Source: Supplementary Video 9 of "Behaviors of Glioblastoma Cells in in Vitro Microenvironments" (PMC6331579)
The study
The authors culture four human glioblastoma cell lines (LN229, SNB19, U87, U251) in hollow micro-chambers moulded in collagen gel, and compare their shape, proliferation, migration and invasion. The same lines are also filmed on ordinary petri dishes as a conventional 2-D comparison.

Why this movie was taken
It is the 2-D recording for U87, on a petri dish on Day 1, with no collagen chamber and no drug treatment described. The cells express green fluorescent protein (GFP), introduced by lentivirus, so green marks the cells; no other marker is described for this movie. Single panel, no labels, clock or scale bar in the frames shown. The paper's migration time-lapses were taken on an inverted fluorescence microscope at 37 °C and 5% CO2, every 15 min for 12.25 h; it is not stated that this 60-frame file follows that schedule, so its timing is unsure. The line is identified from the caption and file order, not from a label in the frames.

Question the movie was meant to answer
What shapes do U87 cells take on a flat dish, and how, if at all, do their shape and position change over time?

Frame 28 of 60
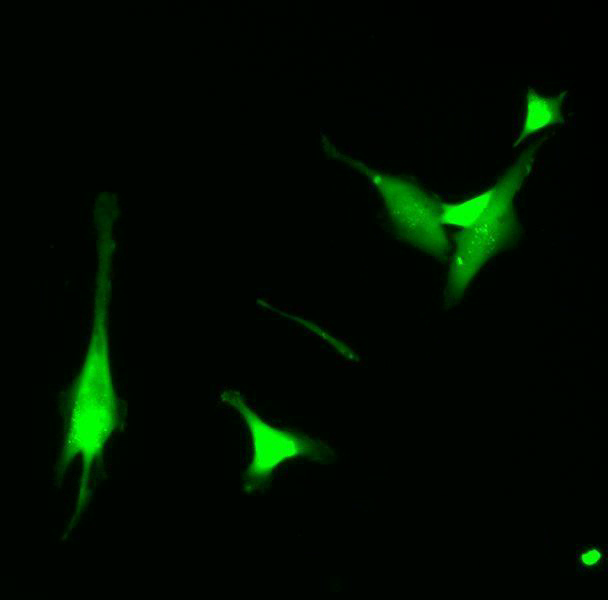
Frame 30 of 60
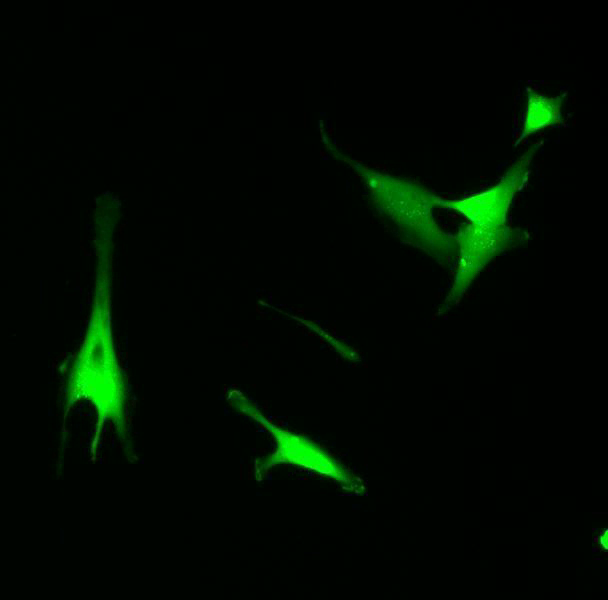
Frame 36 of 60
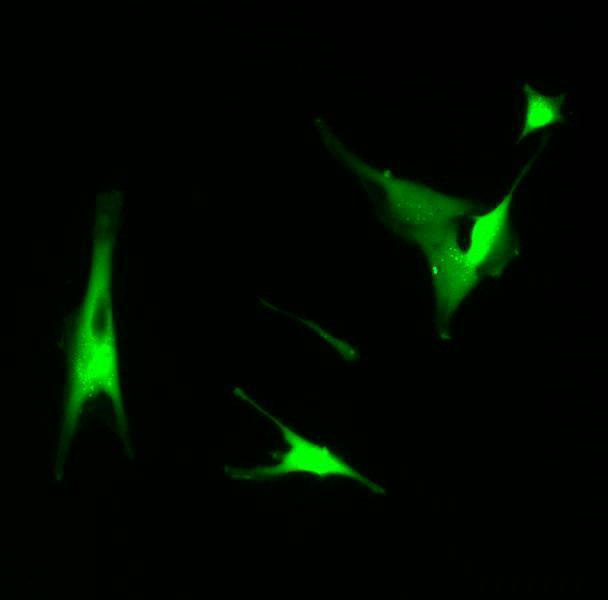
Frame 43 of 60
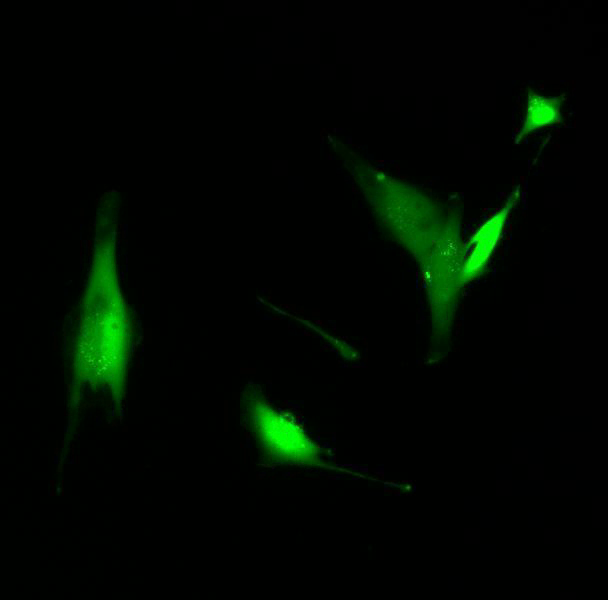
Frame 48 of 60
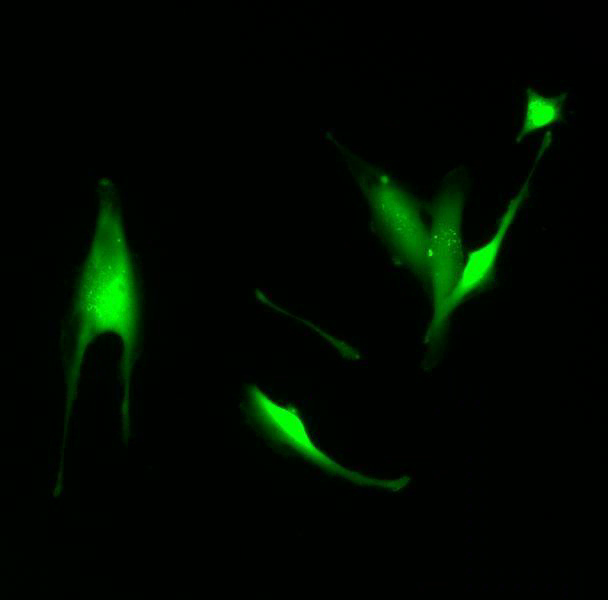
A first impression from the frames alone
Cell body shuttles from one end of a nearly fixed adhesive span to the other, leaving a near mirror-image cell. Seen: the cell starts with its body at one end and a long thin process ending in a widened tip. It ends with the body near that tip and a long thin tail, also ending in a widened tip, on the old body side. Tip-to-tip length changes little while the body moves in two bursts (about 28-32 and 44-50), each as the rear yields. Established: myosin II-dependent saltatory soma translocation is described for neurons and for glioma cells in brain. Inference: here it occurs on a flat dish with no confining matrix, and the mirrored end state suggests the body could shuttle back rather than the whole cell migrating. Note 11 favours contraction over tip protrusion; the return prediction is new.

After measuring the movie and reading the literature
Brain tumour cell body hops along its stalk
One glioblastoma cell on a flat dish moved its body in two jumps towards a thin process that was already stuck down, but its rear foothold let go and another took over, so it crept forward rather than sliding between two fixed ends.

Tests that would settle the shuttling idea cannot be run here: there is no longer film, no nuclear or myosin label, and the only other U87 movie opened is too crowded. The tests that could be run went mostly against a fixed span.

An elongated U87 cell begins with its body near one end and a long thin process reaching to a small widened tip. It ends with the body near that tip and a thin tail behind. The first reader saw a body shuttling between two nearly fixed ends, leaving a mirror-image cell that might shuttle back.

The body movement is real in this one cell. It creeps in frames 14-27, jumps about 63 px in frames 27-32, slows, and jumps about 64 px in frames 43-51 (kymograph). Five measurement settings agree, and neighbouring objects are nearly still. In the first burst the leading tip does not move, so the body advanced along a process that was already attached.

The fixed span is not real. At frames 28-30 the long central rear prong lets go and the rear limit jumps from about 541 to 478 px. A different, left-hand prong then holds the rear and becomes the final tail. Tip-to-tip length falls from about 360 to 296 px and later rises to 328 px; the front advances 29 px during the second burst. Only 3 of 15 windows with large body shifts have both tips still. The body ends at about 0.36 of the span, not the 0.24 of a mirror image, and moves back only 12-17 px.

The best explanation is ordinary stick-slip crawling: a rear anchor yields, the body is drawn up the attached process, another anchor takes over, and the front later advances. The coincidence of the first burst with rear release is seen; tension and myosin are inferred. The second burst may include protrusion.

Of two U87 cells tracked, one shows the two bursts. The second shifts its body to one end once and partly recentres. The four other movies, judged by eye, give no clear repeat.

The source paper's dish data are shapes, proliferation, average speed, directionality and displacement. Nearest in print, U87 and C6 cells on narrow stripes move back and forth along their axis, and blebbistatin slows U87; Schwann cells on coated cover-slips move the nucleus along an existing process. What remains is one example on an unpatterned dish, with visible replacement of rear anchors.

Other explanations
(1) Body shuttling within a fixed two-ended span, with later return (first reader): about 10%. For: front tip fixed to f43; left rear anchor within about 20 px from f30; body passes the midpoint. Against: original rear tip lost, front then advances, both ends shift the same way, only 3 of 15 windows have both tips still, no return beyond 12-17 px. Its required test, a longer film with many cells and both tips tracked, cannot be run here. (2) Focus, drift or exposure artefact: under 2%. For: early frames defocused. Against: both bursts lie in sharp frames with nearly still neighbours and survive five measurement settings. (3) Division rounding or a passing cell merging: under 3%. For: bright round objects float through. Against: no rounding, division or second body in the frames viewed at f26-52. (4) Purely protrusion-led movement: unlikely for burst 1 (front still), not excluded for burst 2.

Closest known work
PMC3972233 (opened), nearest: U87 and C6 glioma cells on 200 x 5 um fibronectin stripes are bipolar and about half show back-and-forth movement; in U87 nucleus and cell move together and blebbistatin slows them. It cites Szabo et al. (not opened) for auto-reverse nuclear migration. Same: same line, elongated shape, movement along the long axis, and the return idea is already in print. Differs: printed stripes, nuclear tracking, true reversals; here an unpatterned dish, one forward passage, no nuclear label. PMC3522601 (opened): Schwann cells on laminin-coated cover-slips; the nucleus moves from one end of the process to the newer end, the back part retracts, some cells reverse. Same: body passage along an existing process on a flat surface. Differs: cell type. PMC11790904 (abstract only): saltatory neuronal migration by leading-process extension then body translocation. PMC6863396 (abstract only): rear retraction and membrane tension in matrix-guided migration. What is left as new: a single example for U87 on an unpatterned dish, with visible replacement of rear anchors.

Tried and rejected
Intensity centroid and tips from a wide crop were disturbed by floating objects, defocus and crop edge; replaced by shape-based core. Fragment registration was unreliable along its long axis. First projection of the second cell cut its upper end at y=405; redone with a slanted mask, which weakens its end-shift because the body partly recentres by f56-60. That mask still sits close to the thin fragment, so its tips are approximate. The three overlapping cells and star cell at upper right could not be separated by one marker and were only viewed; the bright one moves over the others by reshaping as a whole, with no clear two-burst passage. The dark oval in the body (f30-40) was not taken as a nucleus. Other movies were not tracked.

